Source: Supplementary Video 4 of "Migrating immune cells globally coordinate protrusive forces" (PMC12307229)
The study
The authors film mouse dendritic cells, matured from immortalized blood progenitors, migrating through confined spaces (collagen gels, microchannels, under agarose), and ask how the cells arrange their organelles and actin there.

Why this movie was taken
It uses a deformable confinement. Cells follow a CCL19 chemokine gradient between a glass coverslip and an agarose layer that they must lift, either soft (0.5%) or stiff (1%). After a title card, the first part shows cells with EMTB-mCherry (red, microtubule label used to locate the MTOC, the microtubule-organizing center); scale bar 20 µm. The second part shows cells with LifeAct-eGFP (actin, shown black on white) and Hoechst (nucleus, blue). The last frame has three 0.5% panels, with the authors' labels "Central actin back", "front" and "top", and an empty fourth panel; a clock reads 15 min. The frame interval is not stated for this file (similar recordings: 30 s). How the 1% panels are laid out, and whether the clock restarts between parts, was not checked.

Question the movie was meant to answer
How are the nucleus, MTOC and actin arranged in cells moving under agarose, and does agarose stiffness matter?

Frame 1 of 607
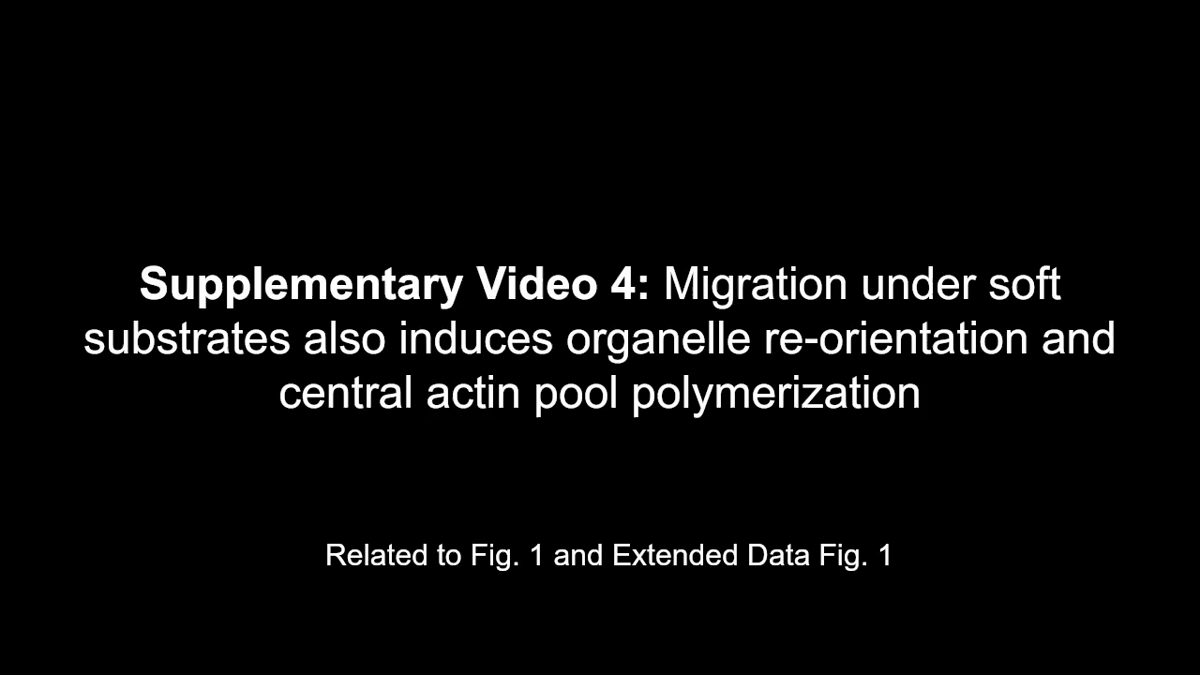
Mature dendritic cells carry antigen from tissue to lymph nodes, following CCL19 and CCL21 through the receptor CCR7. In other work they migrate in an amoeboid way, with little need for adhesion: actin polymerization pushes the front forward, and myosin II contracts the rear and squeezes the nucleus, the bulkiest and stiffest organelle. The MTOC anchors the microtubules. Many crawling mesenchymal cells keep it ahead of the nucleus, whereas leukocytes can lead with the nucleus, which may help them gauge pore size and choose the easier path.

Here a cell climbing the CCL19 gradient has to make its own space by lifting agarose off the glass. Besides its leading-edge actin, it may therefore need a central pool that pushes outward against the load. EMTB-mCherry will show whether the MTOC lies ahead of or behind the nucleus, and LifeAct-eGFP with Hoechst will place actin relative to the nucleus. Comparing 0.5% with 1% agarose asks whether a stiffer load changes that arrangement.

No cell is on view yet: this frame is a title card, stating the authors' conclusion that soft substrates also induce organelle re-orientation and central actin polymerization. I treat that as a claim to test against the cells that follow.

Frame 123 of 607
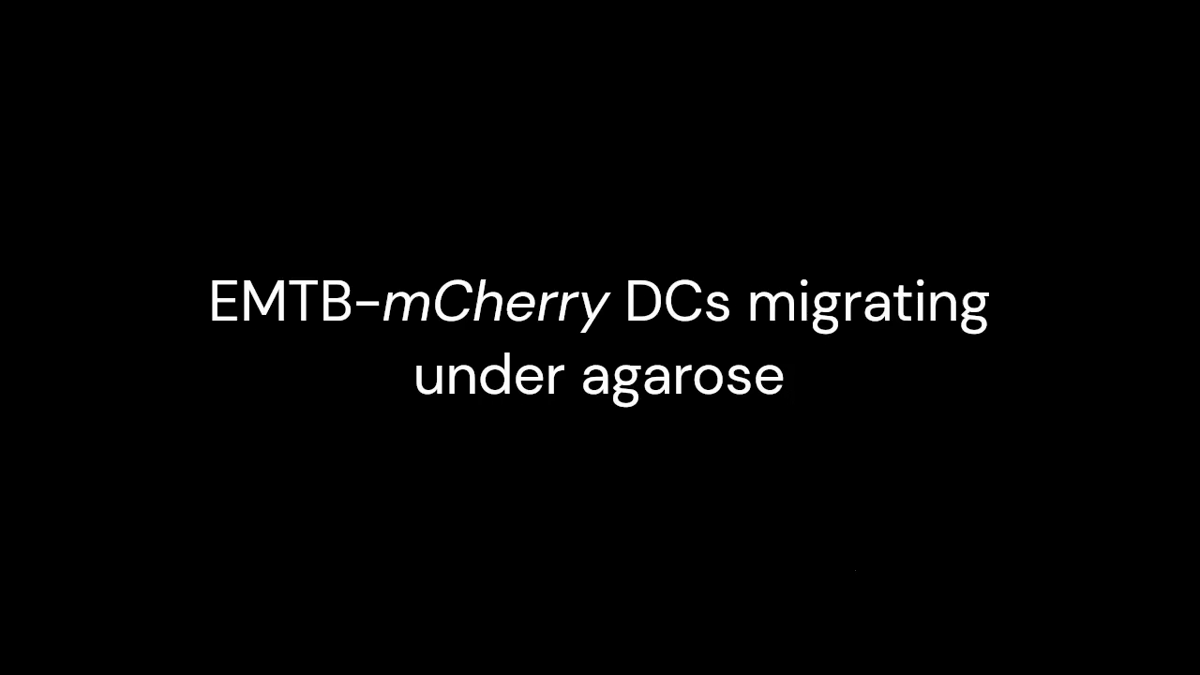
No dendritic cell is on view yet; a second card announces the EMTB-mCherry cells under agarose, so the claim in the title remains untested. What comes next will be read through the microtubules. EMTB is the microtubule-binding domain of ensconsin (MAP7), so it decorates the whole array without marking the centrosome itself. In other work on dendritic cells, microtubules arise almost only at the MTOC, which lies mainly behind the nucleus during migration (PMC7265309). The MTOC should therefore appear here as the bright point where filaments converge.

The useful test is the order along the direction of travel: nucleus first with the MTOC trailing, or the reverse, and whether a cell swaps that order as it pushes under the gel.

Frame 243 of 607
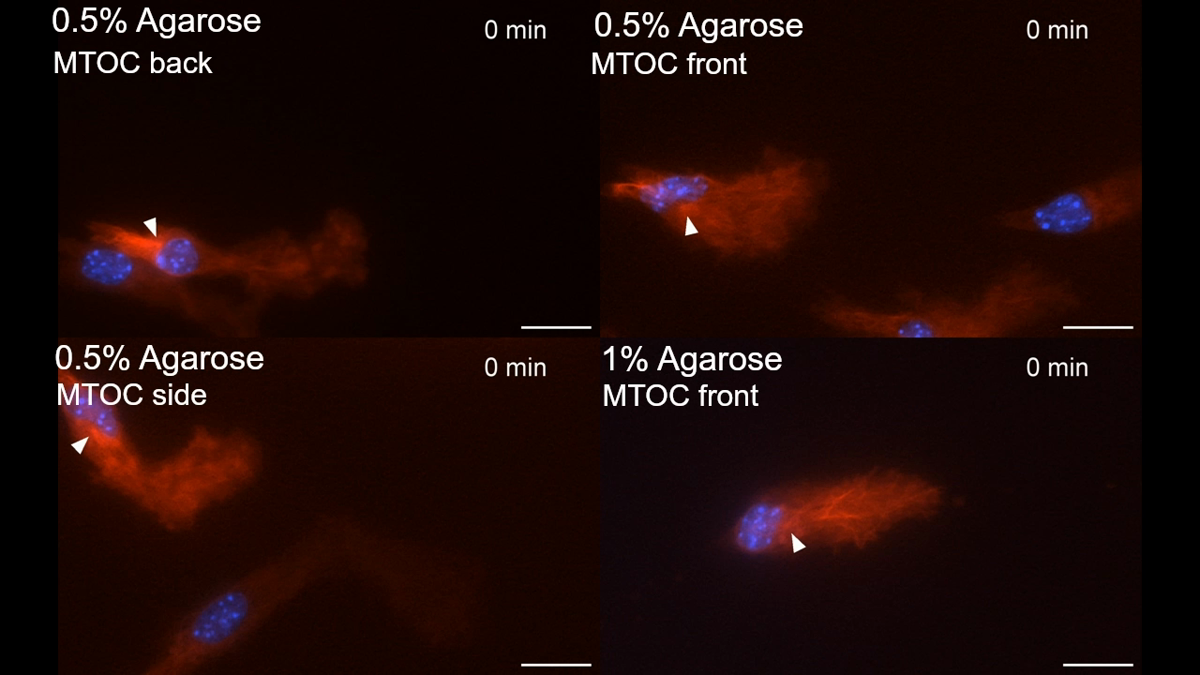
Under soft agarose the dendritic cells hold the MTOC in more than one place relative to the nucleus, which is stained and shows the bright chromocenters typical of mouse. Each arrowed cell looks polarized, with a broad, ruffled front well ahead of the nucleus, though direction of travel is only inferred until they move. In the "back" cell the brightest EMTB-mCherry bundle converges just behind a rounded nucleus, and a much dimmer array reaches the front, about 50 µm ahead.

The 0.5% "front" cell is less clear-cut than its label. Its arrowed focus lies against the nucleus's flank, about 6 µm from the nuclear centre and roughly 60° off the line to the lamella, so one end of the nucleus still reaches farther forward than the MTOC. Microtubules fan from this focus into the lamella, while another bright bundle runs into the tail. In the "side" cell the authors also mark the MTOC beside the nucleus, and the 1% cell fans microtubules from directly ahead of it. Flank positions may be stages in passing, which only later frames could show.

Microtubules trailing the nucleus probably leave it to meet the gel first. One 1% cell cannot tell whether stiffness matters.

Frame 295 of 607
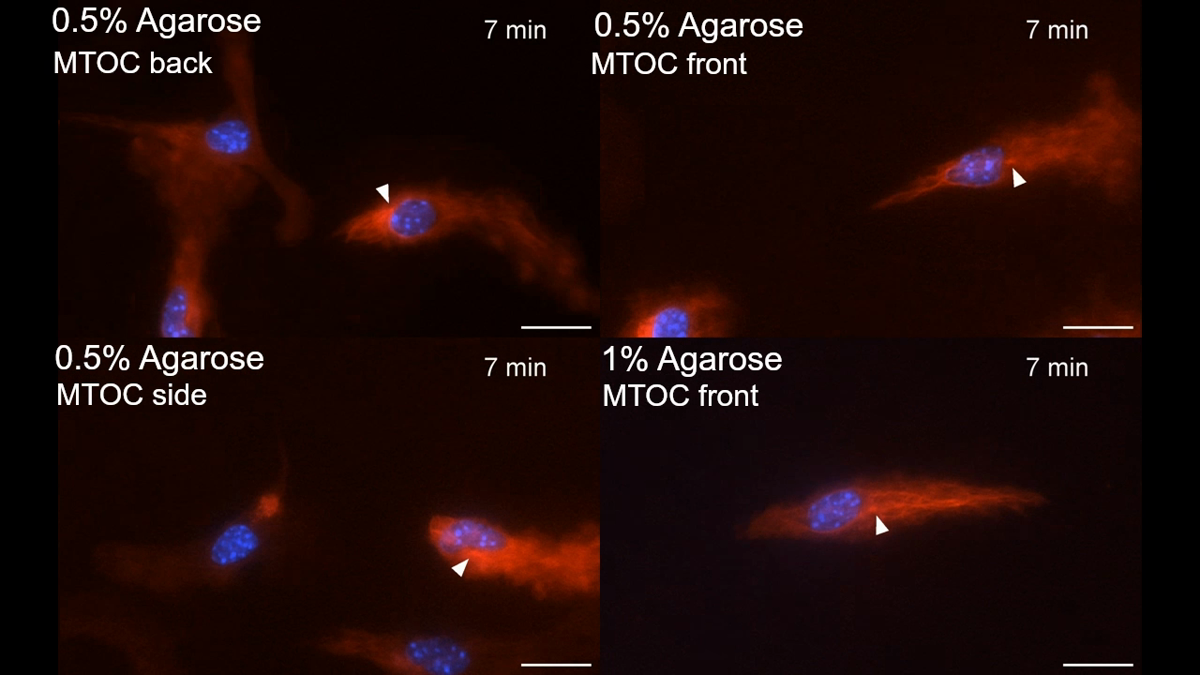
All four arrowed dendritic cells advance behind the fronts inferred earlier, and the 0.5% "front" cell swings its MTOC from the nucleus's flank to directly ahead of it. Its EMTB-mCherry focus starts about 60° off the line of travel, sits in a notch of an angular nucleus at 2–3 min, and from 4 min leads by 7–9 µm. A cell can therefore re-orient MTOC and nucleus while migrating, which supports my idea that a flank position can be a stage in passing. Whether the MTOC is drawn forward or the nucleus rotates round it is not resolved. The "back" and "side" MTOCs keep their places for 7 min, so those arrangements also suit sustained migration.

The "back" cell spreads a forked front by 1–3 min, then draws it into one process by 5 min as its nucleus tilts toward that process. In other work, microtubule loss in dendritic cell protrusions far from the MTOC triggers RhoA-driven retraction (PMC7265309), which could prune the losing lobe here.

Under 1% agarose the nucleus covers about 20 µm, against roughly 70–115 µm in the arrowed 0.5% cells. That cell stretches from about 60 to 94 µm long by 4 min with its rear barely following, then loses its terminal lamella and draws the tip back about 8 µm. A stiffer load may resist nuclear passage, but one cell cannot exclude individual variation.

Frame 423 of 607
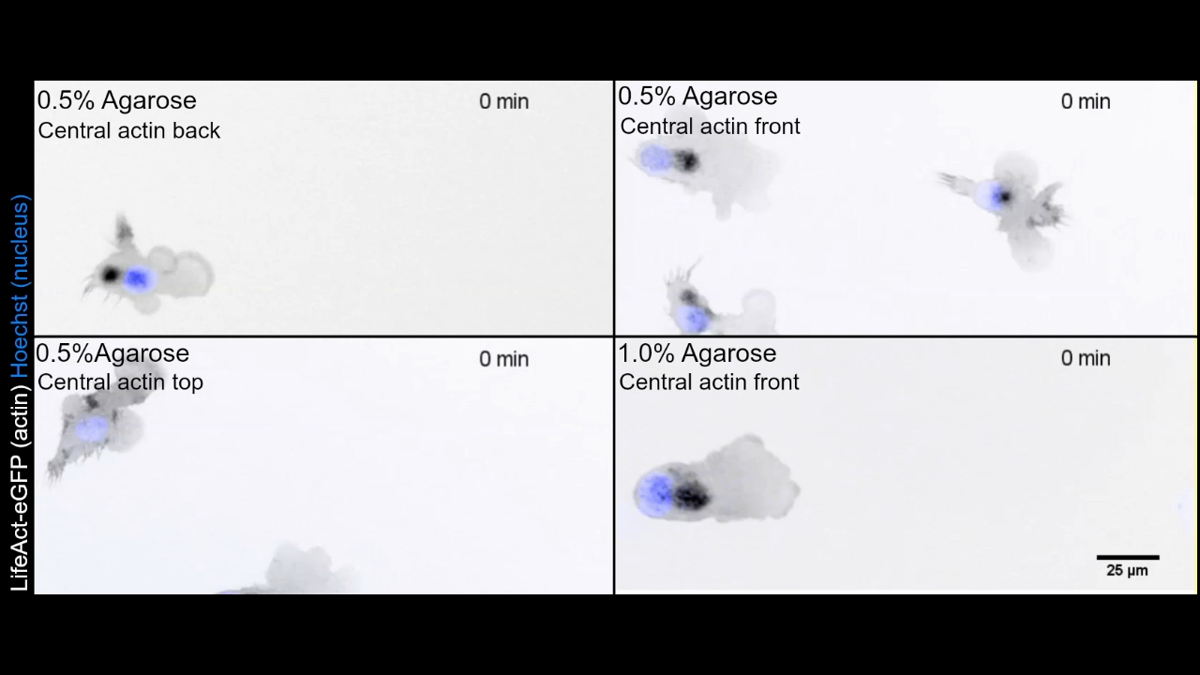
The dendritic cells, a new set imaged for actin at 0 min, mostly concentrate LifeAct-eGFP in a compact pool beside the nucleus, far denser than in their thin fronts. Cell thickness alone is unlikely to explain this, because the pool is sharply localized. In the "back" cell it lies behind the nucleus, with spiky, retraction fibre-like tips at the rear and smooth lobes ahead. In the two labelled "front" cells it sits between nucleus and lamella, but a third cell in that field has its pool on the nucleus's spiky side, so position varies between neighbours. The "top" cell has no such pool yet: actin over its nucleus is sparse, and its densest patch lies about 10 µm from the nuclear centre, near a lobe.

These positions echo the MTOC classes, so pool and MTOC may travel together, but the two markers are in different cells. In zebrafish neutrophils, Cdc42 and WASP build a central actin network that pushes surrounding cells apart (PMC12889812), so this pool could lift the gel. Perinuclear Arp2/3 actin can also help dendritic cells deform the nucleus in constrictions (PMC4796365).

The 1% cell's pool and nucleus look larger, the nucleus about 250 µm² against 95–140 µm², perhaps flattened by the stiffer gel, if all panels share one scale. Direction and persistence still need movement.

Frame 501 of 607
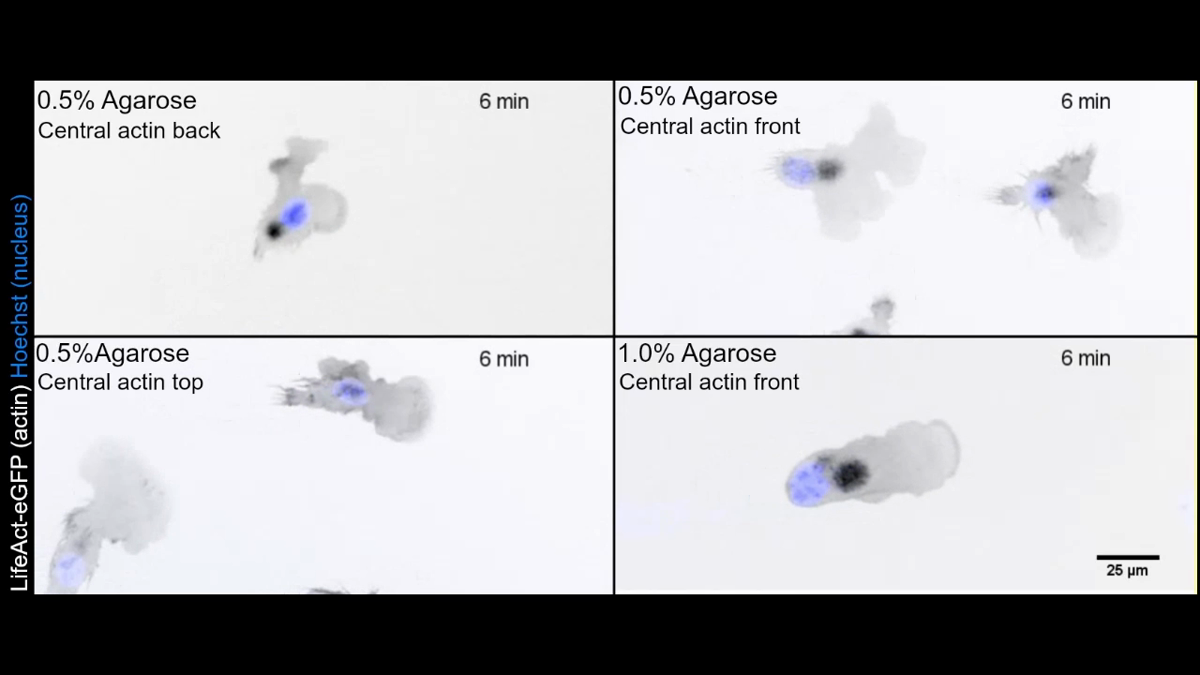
The dendritic cells mostly carry their central actin along as they advance, so the pool can be a sustained part of migration. In the "back" cell it trails the nucleus through several turns, swinging round as competing front lobes appear and withdraw, so nucleus and pool realign with the winning lobe. In the left "front" cell and the 1% cell it stays ahead of the nucleus. In the "top" cell, dense actin gathers over the nucleus only briefly, peaking at 5 min and thinning by 6 min.

The right-hand "front" cell loses its pool between about 2.5 and 4 min, while two side lobes collapse into dense, spiky edges and one new lamella spreads between them. The pool returns at the nucleus's leading edge at about 4.5 min and is strongest at 6 min. The left-hand pool in the same field stays dense throughout, which makes a shift of focus unlikely and points to local disassembly and regrowth. Retracting lobes and pool perhaps compete for the same actin or Arp2/3, or the load may have changed.

If the panels share one scale, the 1% nucleus travels about 60 µm, within the roughly 20–105 µm range under 0.5%. This weakens my earlier suggestion that stiffer agarose slows nuclear passage; lifting itself remains unseen.

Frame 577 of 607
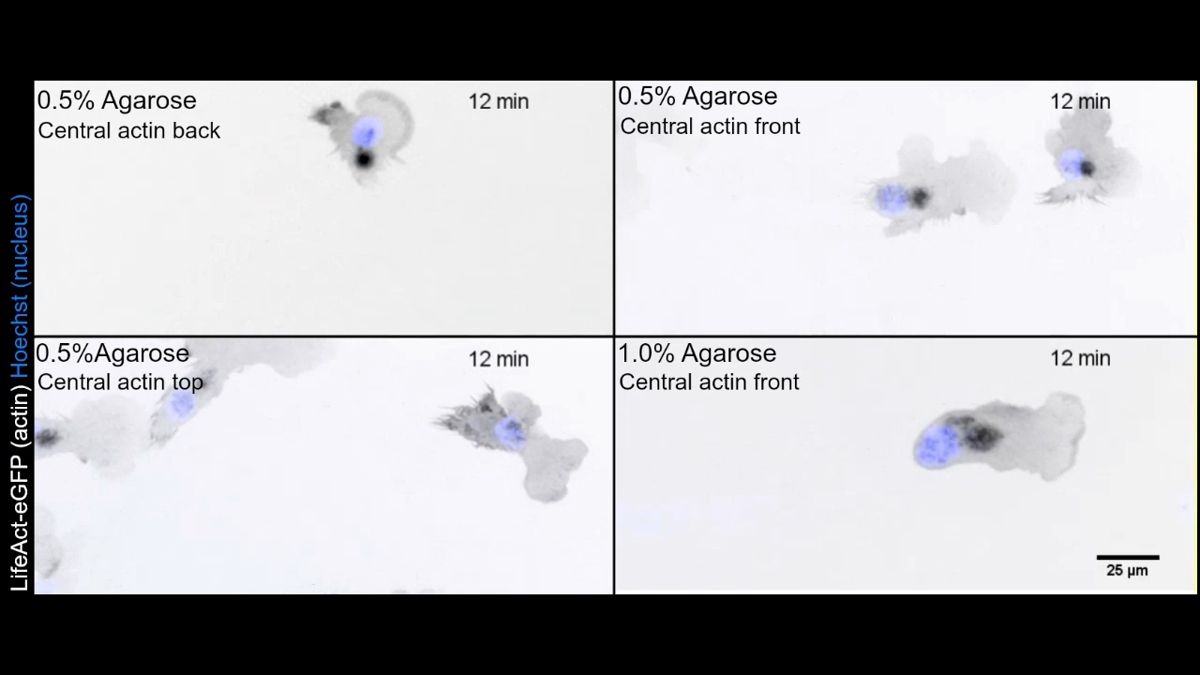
The dendritic cells take the central pool through turns in different ways, which supports local turnover. The right-hand "front" cell loses its leading lamella at 9 min, leaving a spiky edge, and by 10 min spreads a new front at roughly a right angle as the pool nearly vanishes. A faint focus reappears beside the nucleus at 11 min and is dense again by 12. This second loss again accompanies an exchange of lamellae, and the left-hand pool in the same field stays dense, so reassembly is much likelier than focus drift. The "back" cell never loses its pool: it swings round by more than a right angle at about 10 min and turns back near 12 min. Each time a fresh lobe spreads beside the nucleus, the old front shrinks to a dense remnant, and the pool comes to trail again.

The "top" cell slows from about 16 to 7 µm/min at 7–10 min while its lobes compete. Dense actin gathers over its nucleus again at about 8 min and fades by 9 min, before the cell speeds up behind one main front. In that panel, a second cell travels about 80 µm with little visible pool, so a dense pool may not be needed continuously, perhaps where the gel is already lifted.

The 1% nucleus covers about 55 µm, within the 0.5% range, while its pool ahead becomes looser.

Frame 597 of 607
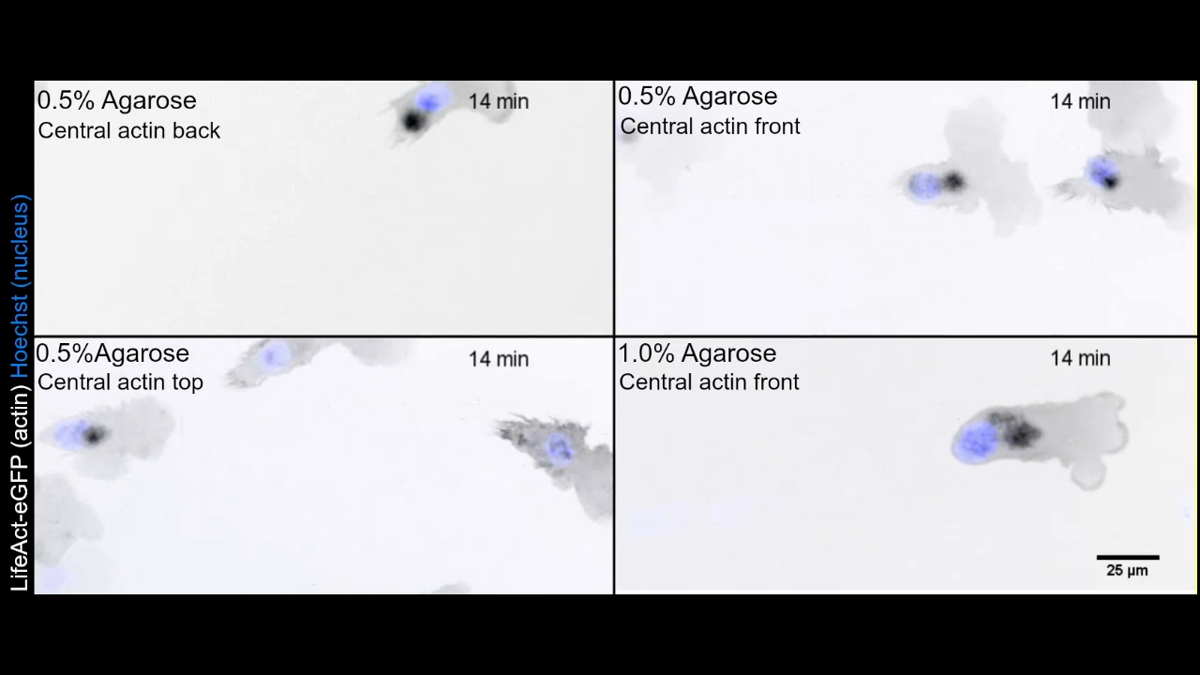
The dendritic cells keep moving with their actin order mostly unchanged, which supports several lasting arrangements under the same soft gel. The "back" cell draws in the dense, spiky remnant of the front it abandoned at its last turn, which is gone by about 14 min, and nucleus and trailing pool advance together behind a curved front. Both "front" cells hold a compact pool, and the right-hand one keeps its regrown focus as it advances. A cell entering the "top" panel carries a dense pool ahead of its nucleus, so placement varies between neighbours and not simply with stiffness.

The "top" cell has only patchy actin over its nucleus, and a lobe beside it collapses into a dense, spiky edge. Its faint-pool neighbour travels fastest, about 40 µm against 12–30 µm in the other 0.5% cells, so pool density does not set speed. Pre-lifted gel remains a guess.

The 1% nucleus covers about 15 µm behind its pool. That cell's smooth, rounded rear contrasts with the spiky 0.5% rears, perhaps through weaker rear attachment. Stiffness alone is a doubtful cause, since the 1% EMTB-mCherry cell drew out a pointed tail.

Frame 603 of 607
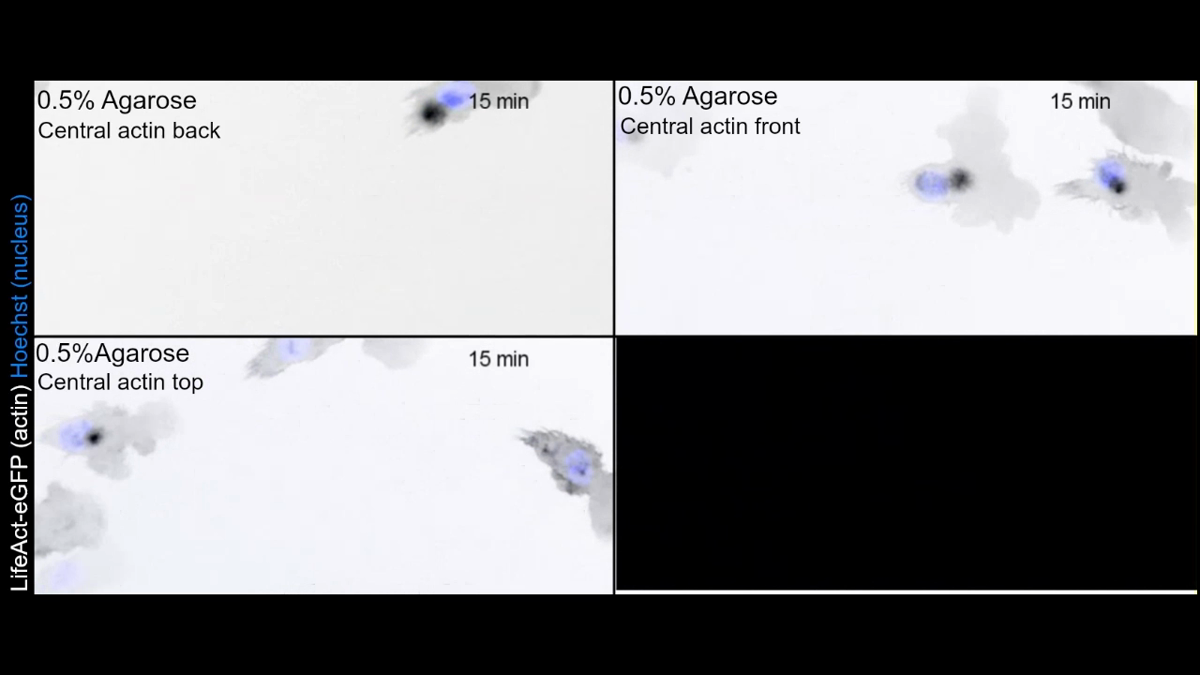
The dendritic cells keep their nucleus-actin order through the last half minute, so central actin holds its place whether a cell is moving quickly or nearly paused. The "back" cell's pool follows its nucleus for about 9 µm as both leave the field. The left "front" cell moves 3 µm, its recent pace, although its lamella still holds diverging lobes, so such lobes need not stop a cell. The cell that entered the "top" panel stalls, its nucleus moving about 1 µm as its front breaks into lobes and its pool tightens to a small, dense focus. Competition between lobes may hold it back, but half a minute is too short to tell; a lack of central actin is clearly not the reason.

The "top" cell, with only scattered actin around its nucleus, moves about 10 µm, as fast as any cell here. Its faint-pool neighbour is leaving the field, so its speed can no longer be judged.

The 1% recording has ended, so its absence is not a response. Central actin occurs under both gels, its position varies under soft gel, and one 1% actin cell cannot settle a stiffness effect. Gel lifting and pool-MTOC coupling remain inferred.

